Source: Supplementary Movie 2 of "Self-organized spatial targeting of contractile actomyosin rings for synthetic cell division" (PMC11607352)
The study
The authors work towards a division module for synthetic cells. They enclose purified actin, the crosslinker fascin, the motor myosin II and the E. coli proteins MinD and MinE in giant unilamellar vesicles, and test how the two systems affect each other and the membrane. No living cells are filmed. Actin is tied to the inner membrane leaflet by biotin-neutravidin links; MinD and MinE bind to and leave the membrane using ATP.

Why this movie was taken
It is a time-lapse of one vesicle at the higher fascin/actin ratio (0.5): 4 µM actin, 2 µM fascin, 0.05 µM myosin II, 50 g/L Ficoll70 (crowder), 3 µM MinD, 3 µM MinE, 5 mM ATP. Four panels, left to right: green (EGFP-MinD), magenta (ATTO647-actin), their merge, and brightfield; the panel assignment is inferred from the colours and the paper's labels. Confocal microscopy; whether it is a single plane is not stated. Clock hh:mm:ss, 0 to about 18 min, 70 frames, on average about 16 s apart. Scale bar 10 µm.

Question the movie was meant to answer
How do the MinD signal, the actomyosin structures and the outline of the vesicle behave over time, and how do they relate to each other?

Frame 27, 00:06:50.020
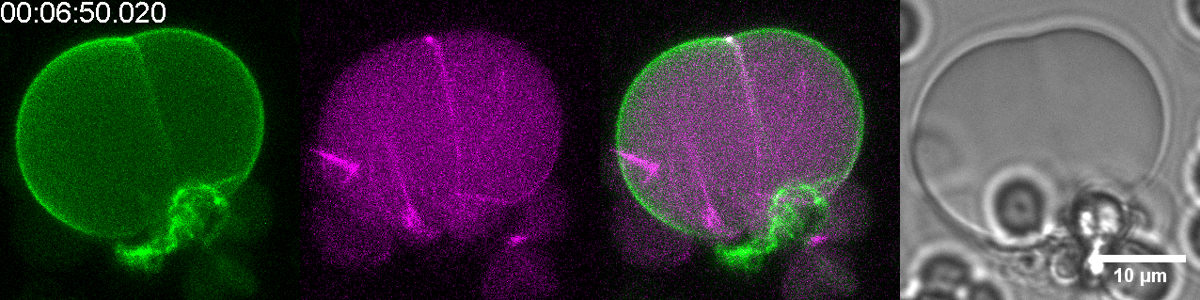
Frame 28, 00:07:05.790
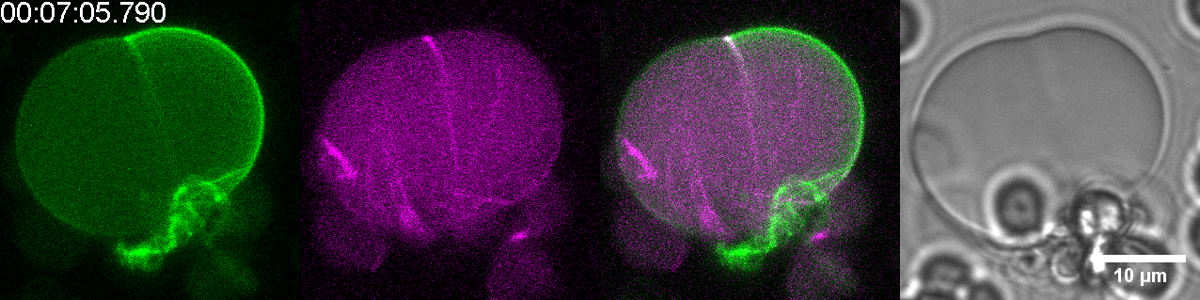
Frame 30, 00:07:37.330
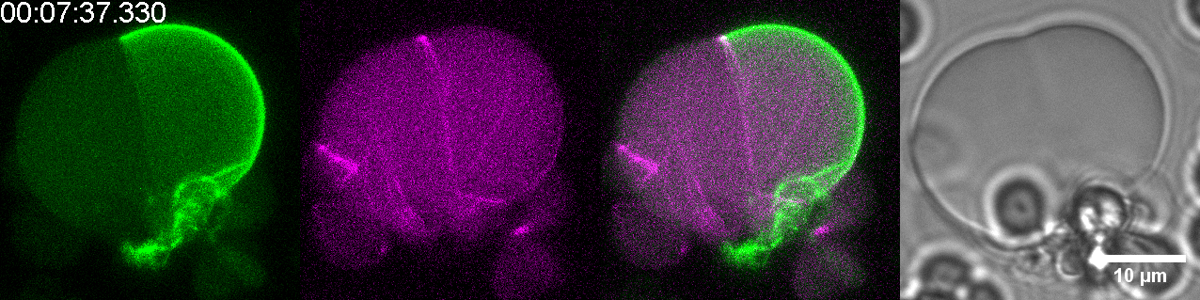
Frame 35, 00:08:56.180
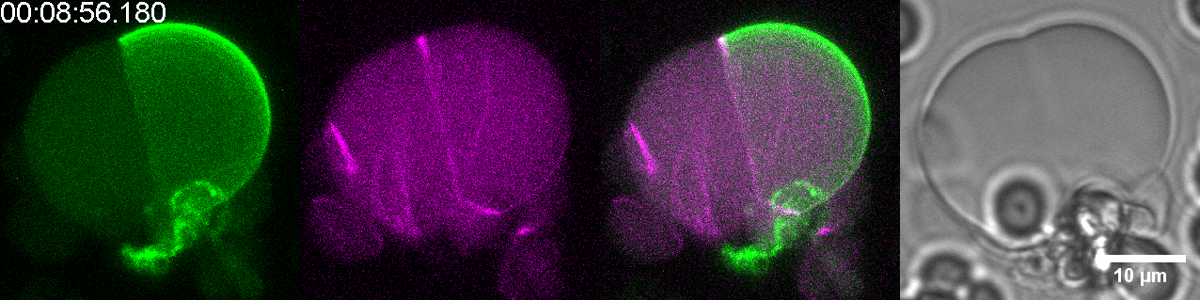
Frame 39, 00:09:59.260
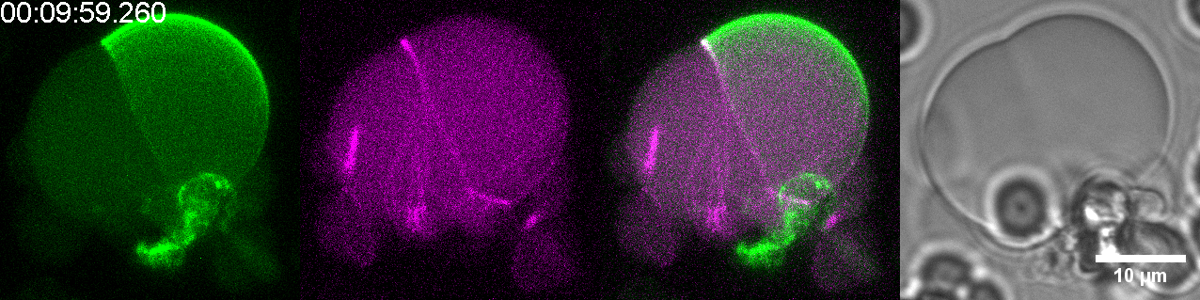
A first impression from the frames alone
The Min pattern locks during one mechanical reorganisation of the vesicle. Seen: from about 8:24 to 10:30 the lower cap empties and partly recoats, the MinD-lined strand to the basal tangle disappears and does not clearly return, the notch slides about 2 µm toward the bare lobe, the coated lobe rises, and the rod swings past vertical to lie further inside. After this the bundle is nearly still and MinD stays on one lobe to the end. Inference: the arrest may follow from the new geometry (larger coated lobe, lost basal connection, tilted hoop) rather than from gradual ageing of the Min chemistry. Known from other liposome work cited in the notes: oscillations can also halt without actin, so the coincidence is not proof.

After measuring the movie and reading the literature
Min pattern starts to switch, then freezes
In one artificial cell pinched by an actin ring, bacterial Min proteins stop swapping sides after a single incomplete attempt while the vesicle is turning; the paper's other side-to-side vesicle also stops near eight minutes, and neither movie can show why.

What is missing comes first. No file here can test cause: there is no set of lock times across vesicles, no actin-free control, no imposed deformation and no varied light dose. Lobe sizes were not measured, and my strand measurement failed to show the disappearance that is visible by eye.

What is seen: an actin hoop pinches the vesicle, and MinD coats one lobe at a time, ending sharply at the hoop. In coordinates fixed to the notch, MinD changes lobe at 3.9 and 6.8 minutes and not again by 18.1. Between 8.7 and 9.7 minutes the right cap begins to leave as in its earlier departure: its lower edge falls from 224 to 86. Earlier, the other lobe filled within about a minute. This time it does not. The cap recoats less fully by 10.3 minutes and stays. That is one incomplete switch in one vesicle.

The accompanying reorganisation is partly whole-body turning. Hoop and basal tangle both turn about 10 degrees and a spot outside moves too. The notch turns about 22 degrees against 11 for the long axis, so ring slip or reshaping may add the rest. Motion starts near 7.1 minutes, before the stated window, and aspect ratio changes only from 0.79 to 0.82. The fastest turn coincides with recoating, which favours a mechanical link; a comparable swing near 5 minutes changed nothing, which does not.

Movie 3 is the one comparable vesicle. It also locks, after 7.45 minutes, and moves about 5 µm, mostly after that last switch. So 2 of 2 pole-to-pole vesicles with actin deformation stop. Its dwells lengthened, 1.7, 1.9, 3.4 minutes, as ageing chemistry might give. Movie 2 does not support slowing: its failed retreat came about 1.8 minutes after the last switch, sooner than its only full dwell of 2.9. Movie 3's locked cap also dims, drifts and stirs at 14-16 minutes. Movie 1 keeps pulsing to 15 minutes through actin rearrangement, against both a universal clock and a simple effect of actin movement, though it has no furrow.

The paper's text says oscillation continued in both vesicles. Fig. 2 gives single time points; Supplementary Fig. 4a shows a static MinD lobe in a furrowed vesicle at 24 hours. Halted and polarised Min patterns are known without actin, and static ones with FtsZ rings. What remains new is the arrest seen live with one incomplete switch before it. I put a change in the chemistry at 0.40 and keep the cause open.

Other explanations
1. Mechanical or geometric trapping (about 0.15). For: recoating at frames 39-40 coincides with the fastest turn, frames 38-39; 2 of 2 locking vesicles also moved; the notch turned about 11 deg more than the body axis. Against: aspect change only 0.03; a similar return swing in frames 19-21 (anchor x 144 -> 130) changed nothing; Movie 1 actin rearranges at about 7.6-8.6 min and pulses follow at 10.05 and 14.36 min, although that vesicle has no furrow.
2. Imaging dose or settling since acquisition start (about 0.20). For: both locks begin within about 7.5-10 min of filming. Against: Movie 1 is active to 15.6 min. Laser dose unknown; untested.
3. Min redistribution drives the motion (about 0.15). For: motion begins as the right cap forms (frames 28-33); the anchor also shifted at the first switch; Movie 3 moves at and after its last switch. Against: the largest jump (frames 37-39) has no switch.
4. Rotation or projection artefact makes the lock (below 0.05). Against: the asymmetry persists in the notch frame for about 8 min. Out-of-plane rotation could still alter the lower-arc values.
Remainder: unknown or mixed.

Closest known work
PMC11607352 (opened), nearest: static MinDE on one lobe of a furrowed vesicle at 24 h. Left as new: seeing the arrest live, its time, and the incomplete switch before it.
PMC6823393 (opened): halted oscillations, mode changes, damping with possible ATP consumption, polarised Min in liposomes without actin. Differs: no ring; no incomplete switch in the passages read.
PMC9569390 (opened, passages): static or pole-to-pole Min with constricting FtsZ rings. Differs: FtsZ; static bipolar rather than one lobe.
PMC9177070 (opened, passages): model with stationary inhomogeneous MinD at lower MinE. Differs: no ring or shape change.
PMC7986748 (opened, passages): membrane deformation by Min; no locking found there.
PMC6667215 (not opened, listing only): confinement and Min wave emergence.

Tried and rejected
Fixed-box strand intensity: did not show disappearance; contaminated by cap and tangle. Outline radius from a fixed centre: dominated by threshold and turning. Basal bundle landmark: jumps between features at frames 28-32. Fixed-box lobe means: confounded by rotation, replaced by the notch-frame kymograph. Movie 1 centroid jumps: may be segmentation, not used. Movie 3 bud tracking: jumps between features after about 11 min; edge positions used instead. Lobe areas and change points with confidence limits, both asked for by the first reader, were not measured; whether each lobe changed size is therefore open. No calls remain.

